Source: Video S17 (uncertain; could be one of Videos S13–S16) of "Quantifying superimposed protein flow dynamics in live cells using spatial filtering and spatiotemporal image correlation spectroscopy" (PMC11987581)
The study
The authors filter fluorescence time series in space before correlation analysis (STICS), aiming to measure separately the displacement of structures and intensity changes passing between neighbouring structures.

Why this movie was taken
Podosomes, micron-sized actin-rich adhesion structures, are one of two cell systems used to test the method. A living human dendritic cell transiently expresses LifeAct-GFP (grey, F-actin), filmed by confocal microscopy at 15 s intervals. Single panel: the image overlaid with STICS arrows showing local direction and speed; arrow length, and apparently colour from blue to red, follow speed. Vectors were calculated over windows of 5 frames (1 min 15 s), moved one frame at a time. Whether they come from the unfiltered, Gaussian-filtered or heterogeneity-map series is not labelled. Scale bar 10 µm; reference arrow 0.5 µm/min. No clock is visible.

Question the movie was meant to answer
In which directions and how fast does the analysed signal move across the podosome area, and how does this vary with place and time?

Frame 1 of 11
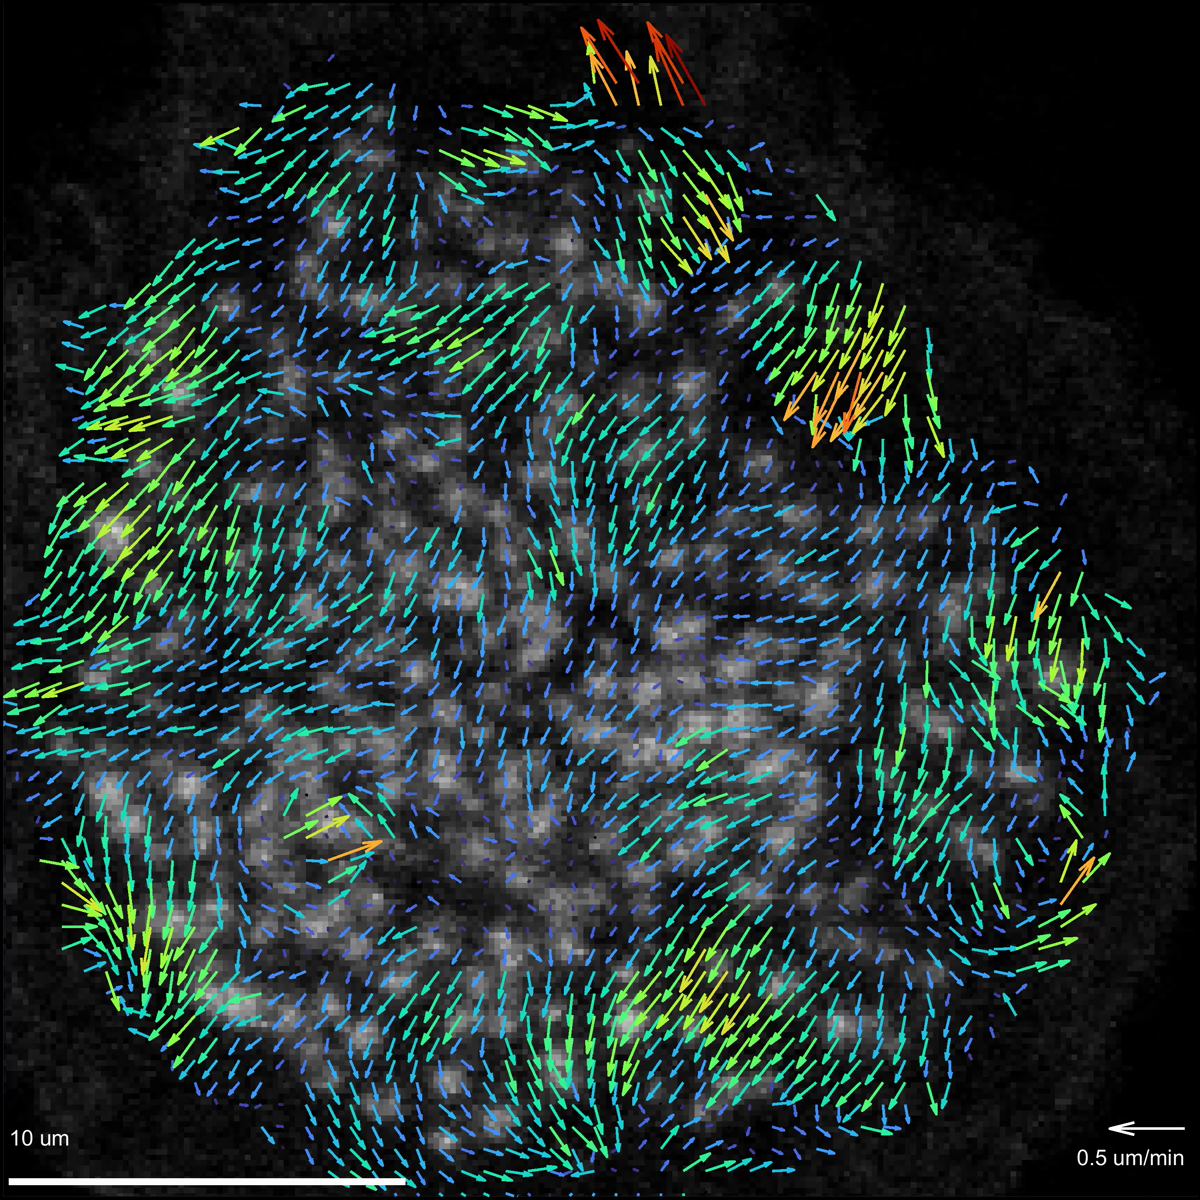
A human dendritic cell presses a dense carpet of podosomes, about 28 µm across, against its substrate, and LifeAct-GFP reports their F-actin as bright, roughly micron-sized spots. From other work, each podosome has a protrusive core of Arp2/3-branched actin, surrounded by an integrin, talin and vinculin ring. Myosin IIA-containing filaments link neighbouring cores, which stiffen and soften as actin polymerises and turns over. Signal can therefore move in two ways: podosomes can shift bodily, or F-actin can rise and fall in sequence across neighbours that stay put. The experiment asks how fast and in which direction this combined signal travels.

The cluster is already established, with closely packed cores throughout and only faint F-actin in the surrounding cell margin. Over this first 75 s window its motion is slow and regionally coherent. Most central vectors are well below 0.5 µm/min, while faster patches lie mainly near the edge. Many point the same way, inward on one flank and outward on the opposite one, which suggests the network is probably shifting as a whole. A small interior group runs against this trend, perhaps from local core turnover. The fastest edge arrows lie over little F-actin, so they are weak evidence for real transport.

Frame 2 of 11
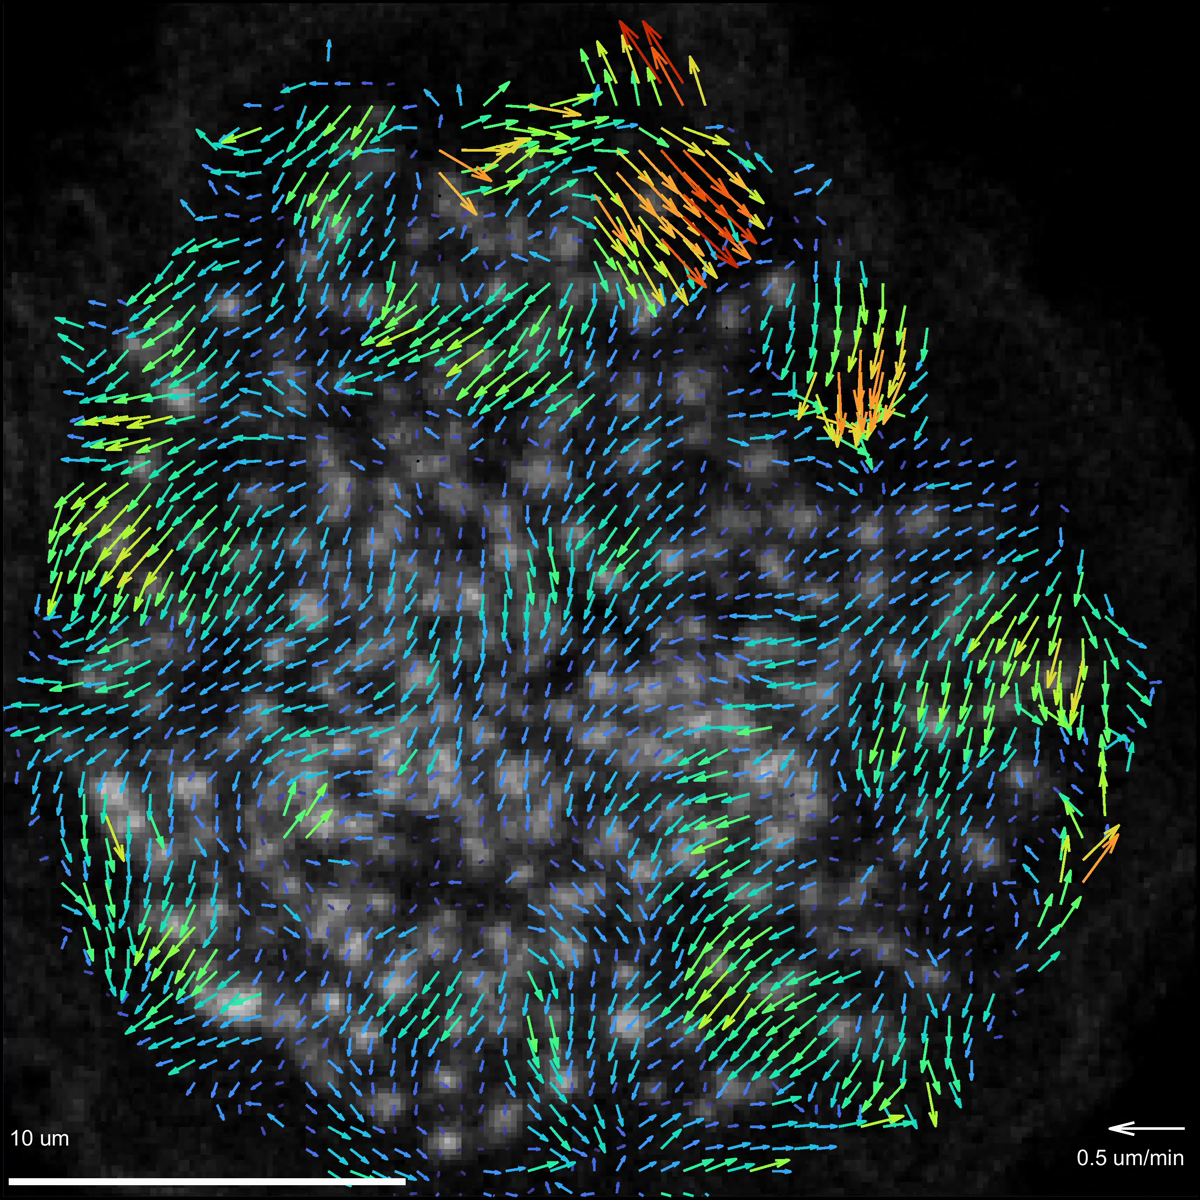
The podosome network keeps its slow, regionally coherent drift, while the sparse margin becomes more active. Where cores are few and dim, one marginal patch of fast flow grows about fourfold in area, and its vectors rise from roughly 0.3 to 0.4 µm/min, with peaks just under 0.5. A neighbouring patch at an indentation of the margin keeps its speed, near 0.33, but turns from inward to along the edge. Even 0.5 µm/min would move a core only about 0.13 µm in 15 s, and the dense network shifts much less than that. F-actin within cores varies meanwhile: one bright core on the outward-moving flank loses about a third of its peak signal.

Consecutive windows share four of five images. So abrupt local acceleration probably reflects a weak core gaining or losing F-actin, or noise in low signal, rather than podosomes suddenly speeding up. Uneven myosin pull remains possible. The small interior group running against the trend has also shrunk and slowed, which fits brief local actin turnover better than sustained transport. The dense centre stays slow and similarly oriented, as expected if linked cores restrain one another.

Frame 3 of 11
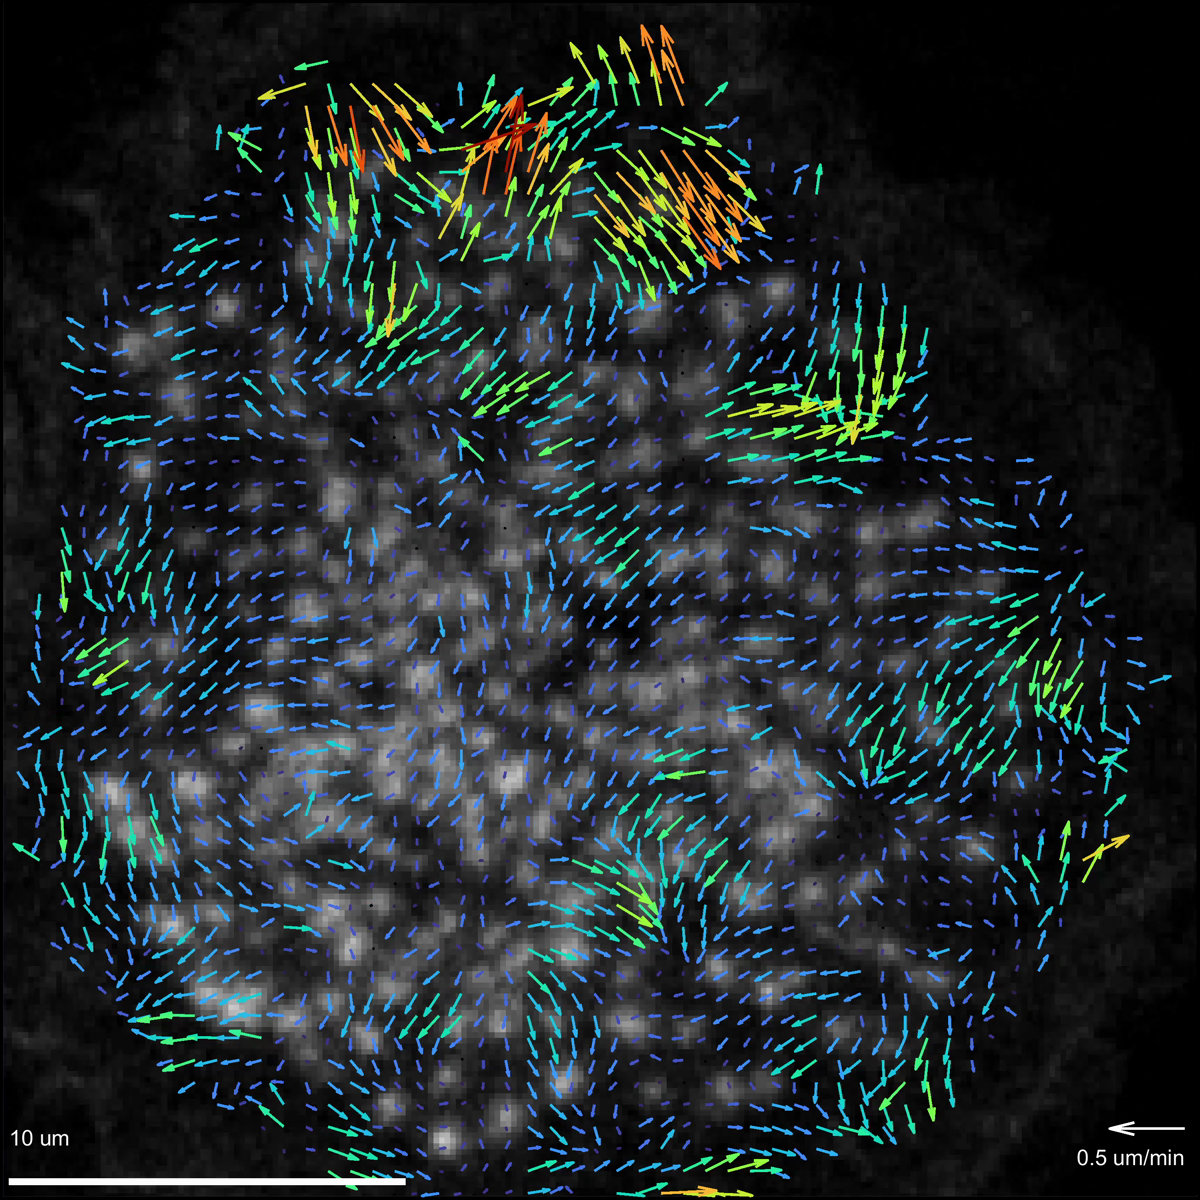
The podosome network's shared drift is weakening and breaking into local patches. The common displacement falls by almost half, to about 0.05 µm/min, and about one vector in four now runs against it. The outward-moving flank drops from about 0.2 to roughly 0.12 µm/min, but the opposite flank and the dense centre slow as well. A loose collective shift that eases would do this, and the cores' own mean displacement slows too.

F-actin turnover is strong on the slowed flank. Two cores lose more than half of their peak signal within one interval, and a spot that was bright beneath the earlier fast vectors has now fallen to less than half its level in the first frame. This loss may weaken the local flow signal on top of the fading common motion.

Flow is now fastest along one sparse margin, at about 0.35-0.45 µm/min with peaks near 0.5, where inward and outward streams lie side by side over dim cores. A smaller interior group converges on one point. Either could reflect uneven actomyosin pull, but adjacent cores gaining and losing F-actin out of step would look similar, and the weak marginal signal makes noise likely there.

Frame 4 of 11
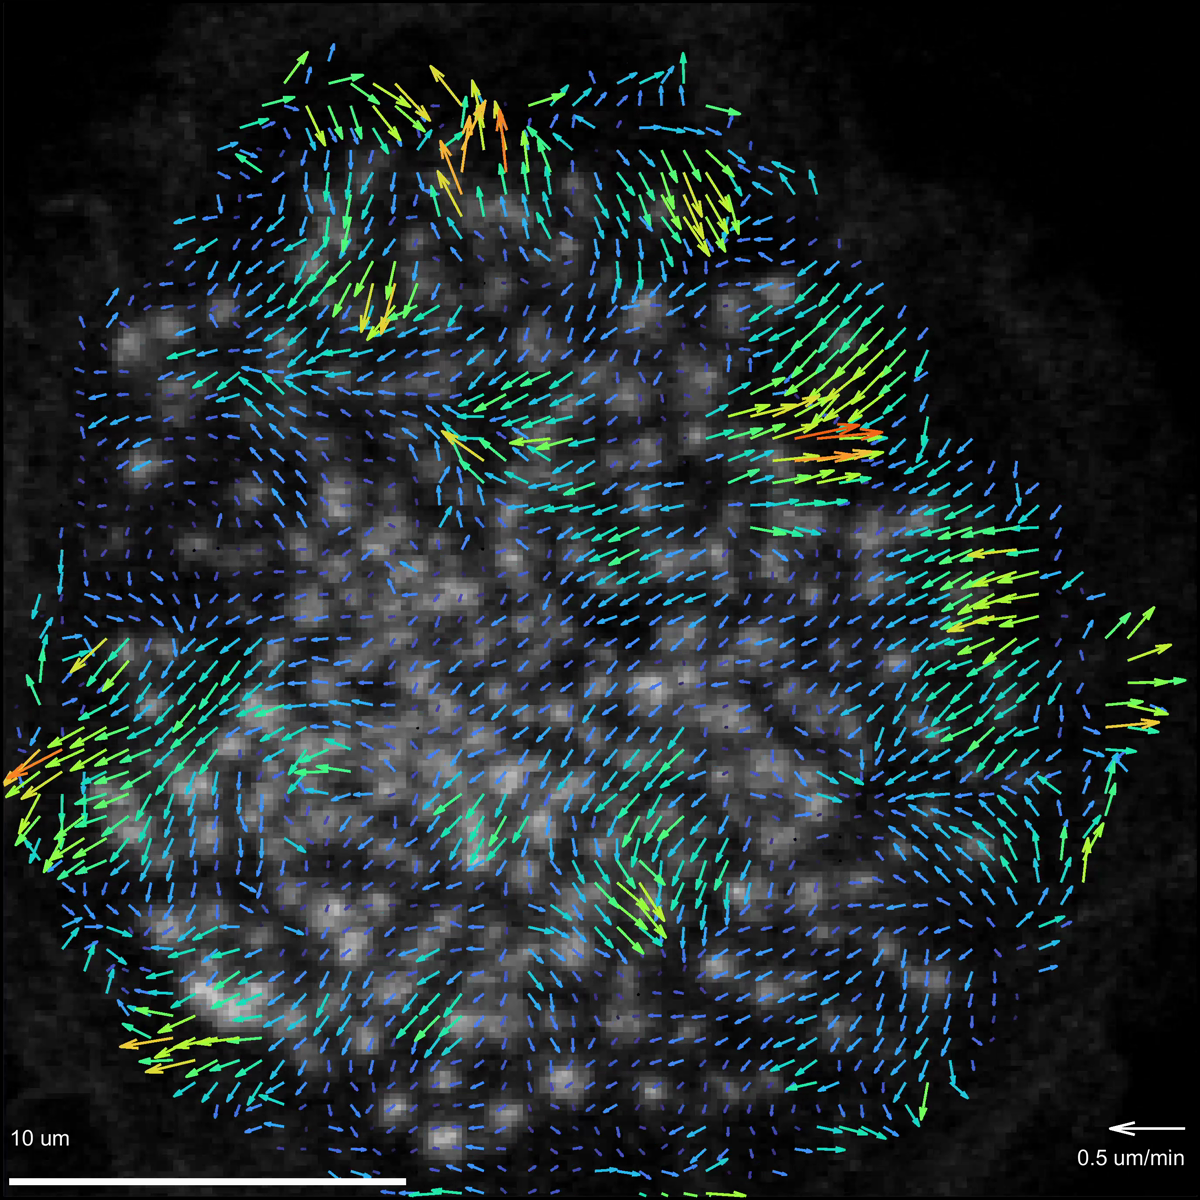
The podosome network's shared drift partly returns, so the weakening I described in the last note was brief. The inward flank quickens from about 0.12 to 0.16 µm/min, with one patch near 0.3, and part of the outward flank reaches about 0.3-0.4, while the rest of that flank stays slow. Much of the slower centre between them leans the same way. Regions far apart quickening together favours a loose collective shift, perhaps driven by actomyosin tension across linked cores. Some cores on the outward flank also look dimmer, one by about a fifth, so F-actin turnover may contribute.

Elsewhere the flow stays local. Beside one indentation of the margin, an inward stream broadens while the outward stream facing it runs at about 0.3 µm/min, with a peak near 0.45. They meet over a gap with few cores, too few to show whether structures there are really drawn together, so F-actin changes in weak structures, or noise, seem as likely as contraction. The interior convergence persists, but overlapping windows make that weak evidence for a stable contractile site.

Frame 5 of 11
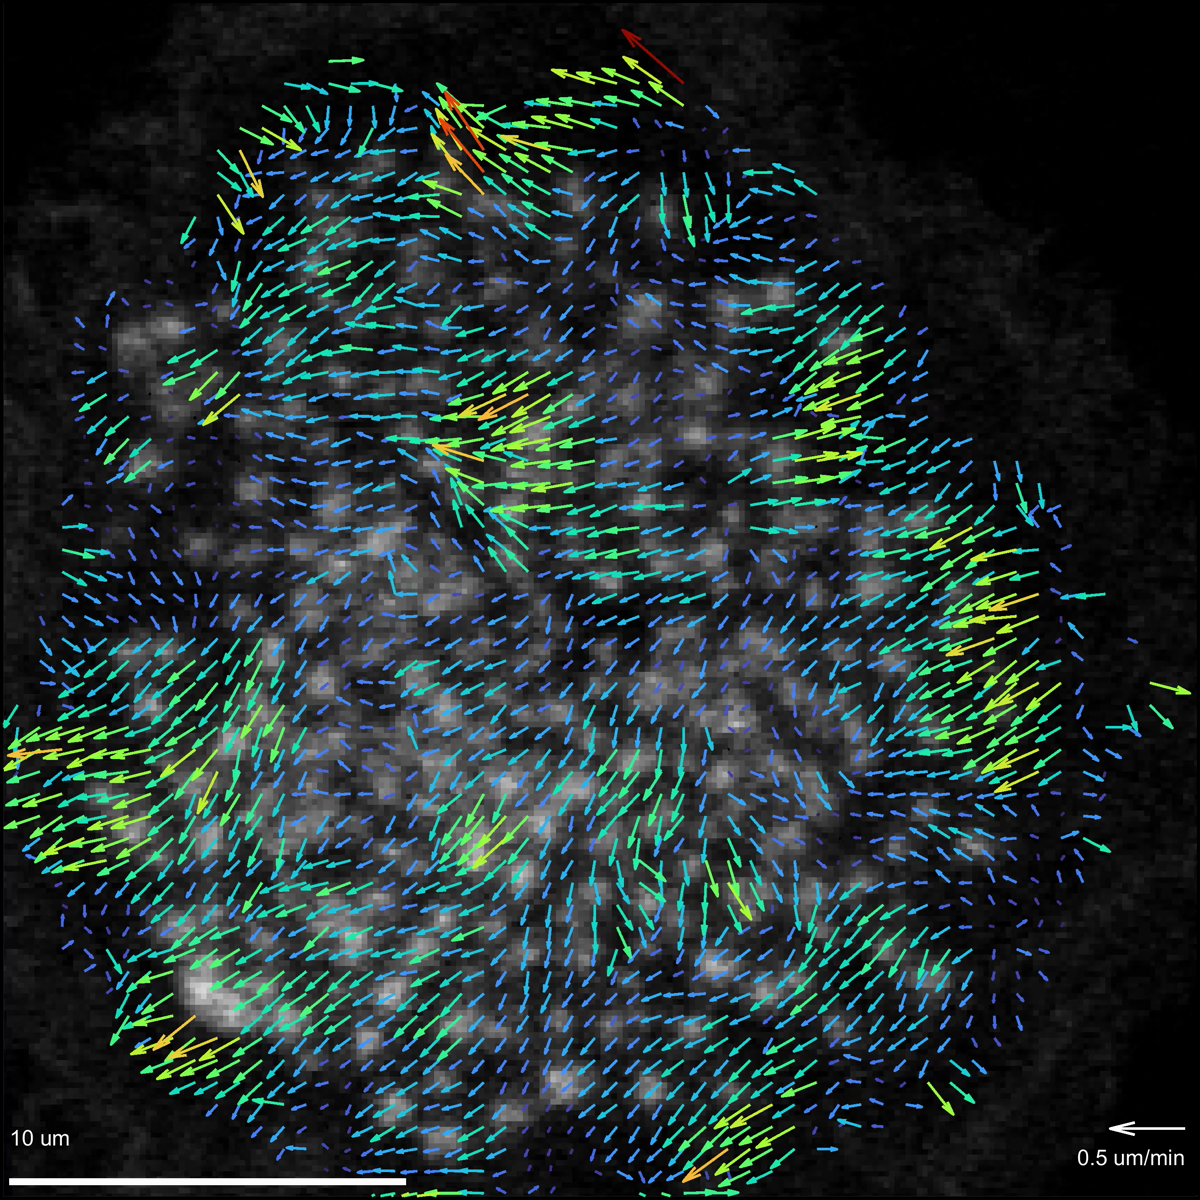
The podosome network now shows its most coherent flow so far, with one shared direction running from the inward-moving flank, through the centre, to the outward-moving flank. Areas that were slow or pointed elsewhere have joined it, reaching about 0.2-0.3 µm/min, and the opposing outward stream at the marginal indentation has given way to inward flow. The cores themselves shift the same way, by about 0.08 µm/min on average, so bodily displacement supplies much of this shared flow. Tension passed through actomyosin-linked cores could produce it. Slight drift of the whole cell or stage could add a uniform component, but not the several-fold differences in speed between regions.

Local turnover continues on top of this. The interior convergence I described is now better read as a one-way stream that slows downstream. It runs at about 0.3 µm/min, 0.4 at most, over a spot where F-actin has brightened by about a third, so gain of actin may inflate its speed. Elsewhere, a bright core near the margin dims and a cluster on the outward side brightens slightly.

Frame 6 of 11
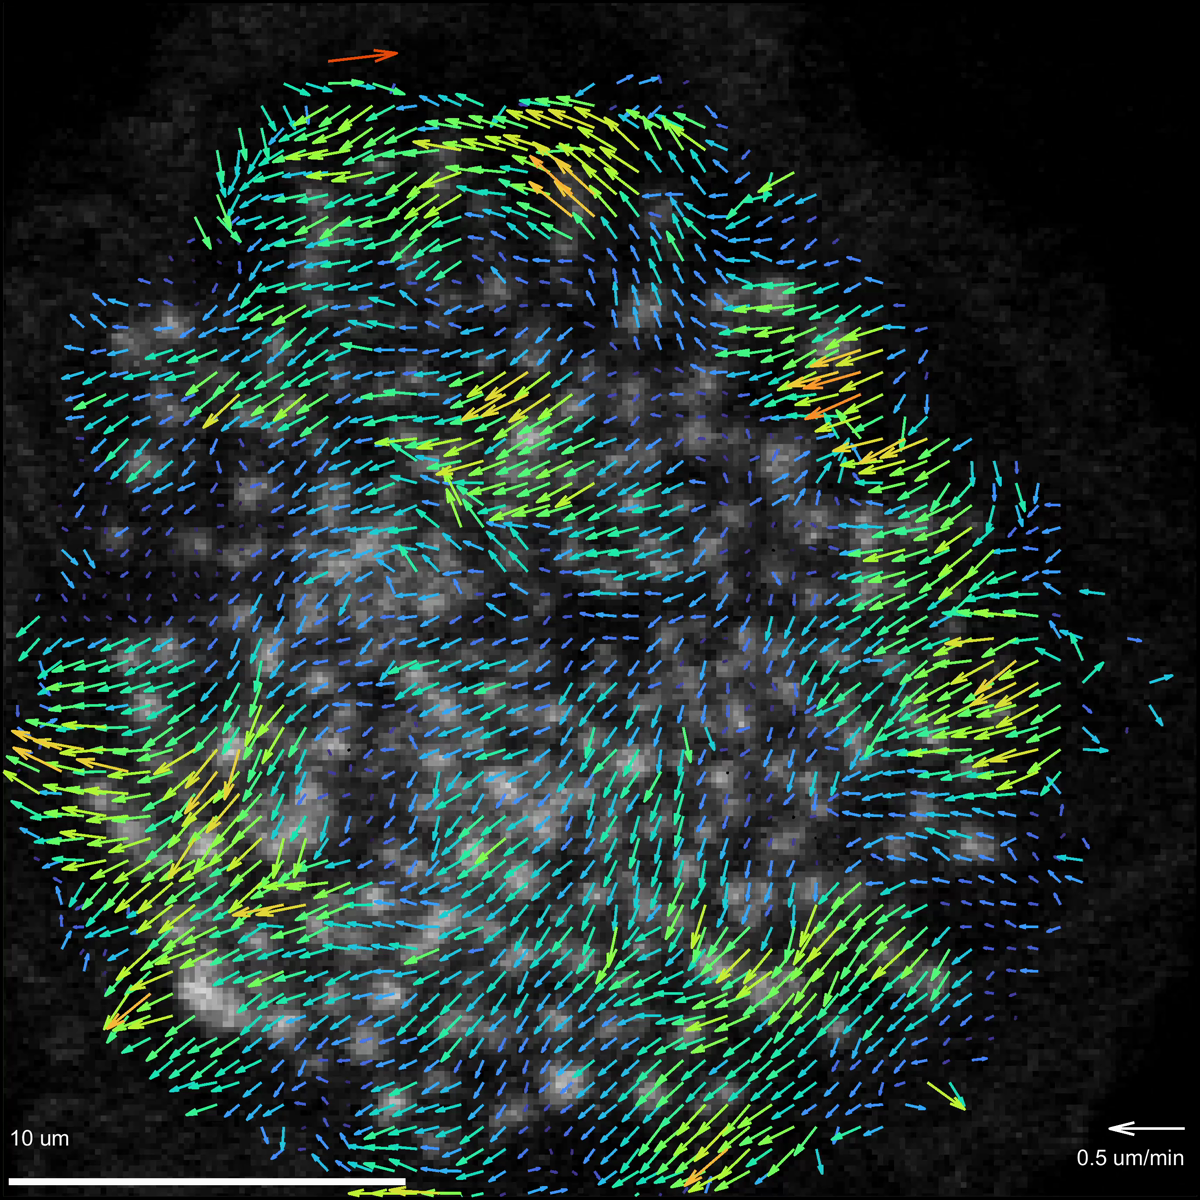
The podosome network strengthens its shared drift and extends it to the margin. A continuous stream of about 0.3-0.4 µm/min now bends along one sparse edge, where the vectors were scattered before, and the outward-moving flank widens and quickens. This is the first window that shares no images with frame 1, yet both flanks keep their direction, so the bias is probably persistent. Actomyosin-linked cores shifting together could produce it, as could slight whole-cell drift plus local differences.

The cores confirm that structures move. Their centres shift on average about 0.1 µm/min in the arrows' direction, roughly 0.03 µm per image, which is far below a core's width and easily missed by eye.

Actin turnover still colours local flow. The outward stream at the indentation is gone as F-actin brightens in nearby cores, and a small marginal group has reversed, which fits intensity change or noise better than podosomes turning round. The interior stream persists over a spot that is still gaining F-actin.

